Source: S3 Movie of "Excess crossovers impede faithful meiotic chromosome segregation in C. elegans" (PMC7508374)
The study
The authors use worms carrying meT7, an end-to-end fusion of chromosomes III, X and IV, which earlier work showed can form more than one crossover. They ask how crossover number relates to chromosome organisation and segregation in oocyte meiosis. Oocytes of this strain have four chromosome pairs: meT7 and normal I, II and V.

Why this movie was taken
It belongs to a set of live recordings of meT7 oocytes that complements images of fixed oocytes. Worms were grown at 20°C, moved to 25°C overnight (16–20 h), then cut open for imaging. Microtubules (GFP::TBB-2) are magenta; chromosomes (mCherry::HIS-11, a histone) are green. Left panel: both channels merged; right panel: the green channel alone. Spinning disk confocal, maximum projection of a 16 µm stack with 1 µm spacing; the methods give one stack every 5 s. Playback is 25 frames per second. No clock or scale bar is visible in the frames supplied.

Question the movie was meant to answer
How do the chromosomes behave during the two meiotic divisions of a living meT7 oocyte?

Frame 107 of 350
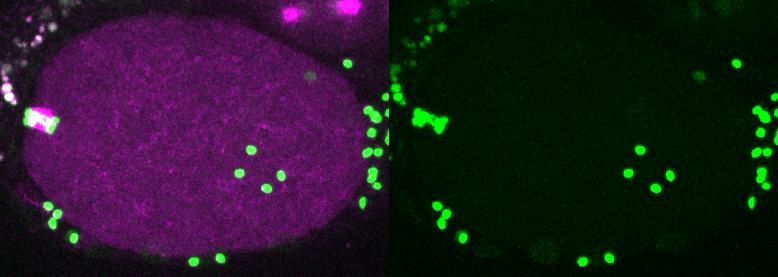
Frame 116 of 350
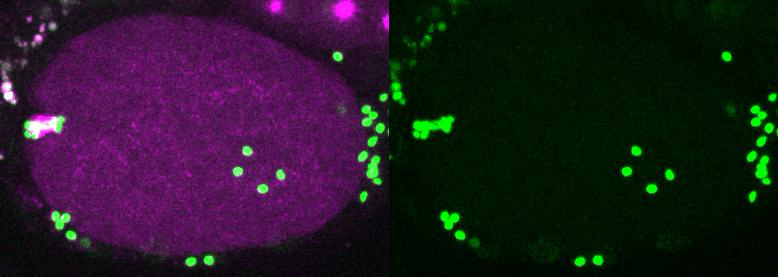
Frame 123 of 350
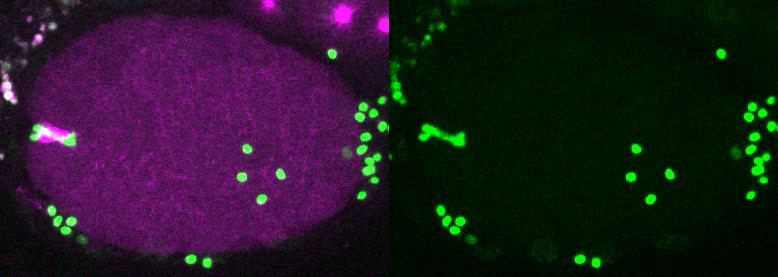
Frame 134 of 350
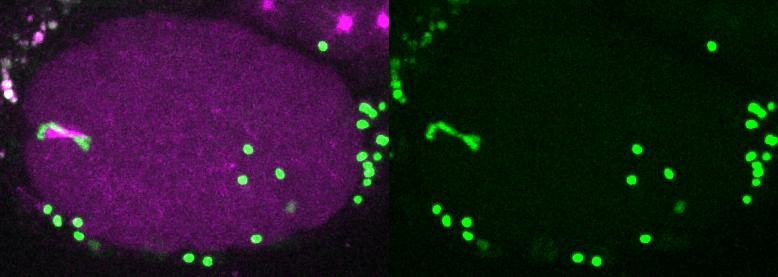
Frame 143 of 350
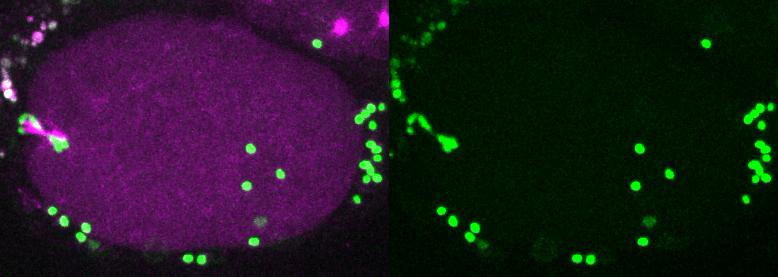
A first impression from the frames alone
One chromatin bridge lasts through anaphase I and resolves near its inner end, leaving a tapered rod on the outer set. Seen: one HIS-11 strand joins the sets from about frame 100 and stays continuous while the spindle turns (107, 116, 123, 134). It thins most beside the inner set (134–143) and is no longer distinct by about 150–160. A dense tapered rod then points from the outer set toward a block in the inner set. Established: anaphase I needs cohesin removed from the correct arms, and extra crossovers create domains where one cleaved region does not release the homologs. Inference: rod and block are the two meT7 copies, and the last link was near one end rather than midway. The asymmetry and the single strand are more specific than 'lagging chromatin'. Unequal breakage, or elastic recoil after release, could give the same shape.

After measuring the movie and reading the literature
Bridge between fused chromosomes stretches thin, then parts
In one worm egg the two copies of a triple-length fused chromosome stay joined by a strand during the first division and later part, as the authors already show for this same egg, and the off-centre look of the last link does not reveal where along the chromosome it lies.

When homologous chromosomes part in the first oocyte division, every link between them must be released. The triple fusion meT7 often makes more than one crossover, and its copies can stay joined. In this single oocyte they do. Where on meT7 the last link lies, and what holds or releases it, cannot be tested: no locus, cohesin or nuclease was imaged.

From the start of segregation (frame 88) histone signal joins the outer set, bound for the polar body, to the inner set. The chromatin lengthens from 38 to 71 pixels and its thinnest section falls about tenfold by 138-143. The first reader saw this, but three points need narrowing. A single strand is resolved only from about frame 124; before that the link is broad, near saturation, and could be two strands. Loss cannot be timed closely: against unconnected sperm pairs the link is supported at 138-148 (7-9 of 11 frames), doubtful at 149-163, and undetected from 164 (0-1 of 14). The result at 156-163 swings from 1 to 6 of 8 with threshold. The same test finds the known tether in S1 in 34-38 of 41 frames. And 'near the inner end' describes shape: by signal the neck divides the chromatin near half.

Rod and block are probably the two meT7 copies. They hold a median 49% (11 frames) and 52% (5 frames) of their sets, where meT7 should be about half and any normal chromosome at most a fifth. Against an equal split, the rod's share is lower than the block's on 5 of 5 paired frames, by 4-10 points. Saturation and depth may explain that, but a modest unequal break is not excluded. The inner set later divides without a visible tether.

I expected the spindle waist to explain the off-centre neck. Measurement did not support this early on: the neck is present from about 124, yet a waist is found in only 5 of 19 frames to 142. At 143-148 they coincide in 6 of 6. The reason for the off-centre neck stays open. Neither other movie shows it (0 of 2).

The source paper already reports the event. Figure 6A row iv is this oocyte, with arrowheads on the bridge. It is one of 3 of 14 whose bridge resolves. The Discussion offers faulty cohesin release, unresolved intermediates and multi-strand crossovers, and a second fusion, mnT12, also makes bridges. What is left is a description of bridge shape in one oocyte.

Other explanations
(a) Last link at a set place near one meT7 end, defined by crossovers and cohesion domains: about 0.2. FOR: link at the rod tip and a pulled corner of the block; neck off-centre before any clear tubulin waist. AGAINST: 0 of 2 other movies show it; a holocentric chromosome dragged by any late link becomes a rod with the link at its tip; signal divides near half. The locus test could not be run.

(b) Unequal breakage: about 0.15. FOR: rod share below block share on 5 of 5 paired frames, by 4-10 points. AGAINST: no fragment seen; each piece is still about half its set; saturation and depth give the same bias.

(c) Cutting at the spindle waist or midbody, for example by LEM-3: about 0.3 as a contributor. FOR: waist and neck coincide at 143-148 in 6 of 6 frames; lem-3(RNAi) raises bridges in this strain; LEM-3 lies at the midbody and between dividing meiotic nuclei. AGAINST: no waist with the early neck (14 of 19 frames); LEM-3 not imaged.

(d) Overlap in projection or optical blur: about 0.1 at 124-148 (3-4 of 11 frames at 138-148 do not exceed unconnected sperm, depending on threshold, though gaps of 2-3 px cannot discriminate); about 0.5 at 149-163.

(e) Two parallel strands before about 123: about 0.35; dim patches in the broad link, near saturation and compression limits.

(f) Elastic recoil after release shaping the rod: cannot be excluded, but the outer chromatin was already an elongated arc at 124-142, before parting.

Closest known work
Nearest: PMC7508374 (opened; source) shows this same oocyte, its bridge, its resolution and candidate causes. Left as new: only a description of neck position and signal shares in one oocyte, with no new mechanism.
PMC3715425 (opened, passages): live imaging of joint-molecule resolution mutants shows meiosis I chromatin bridges apparently resolved in meiosis II; differs in cause and later timing.
PMC6007928 (opened, passages): LEM-3 lies between dividing meiotic nuclei and limits persistent bridges with slx-4; no fusion chromosome.
PMC5820297 (opened, passages): LEM-3 at the midbody processes bridges in embryonic mitosis; different division.
PMC5827026 (abstract opening only): Aurora B and REC-8 phosphorylation in cohesion release at anaphase I; no bridge geometry.
PMC4718638 (abstract opening only): mitotic bridges rarely break in anaphase; different system.

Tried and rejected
My first reading that the link clearly lasts to frame 163 was dropped: with thresholds 70/90/120 only 1/5/6 of 8 frames at 156-163 exceed control. My first share figures (58% and 56%) came from selected frames; all usable frames give medians of 49% and 52%, with the rod lower on 5 of 5 paired frames. The spindle waist as origin of the neck, first judged by eye, was measured and not supported before 143. Path tracing gave false end minima on 105, 108, 111 and 114-118. Automatic splitting failed on many frames in S1 and the main movie; only valid rows used. The watershed cut rod or block in two on some frames (155, 157, 161, 164); shares use whole objects only. Literature searches gave no closer paper than the source.

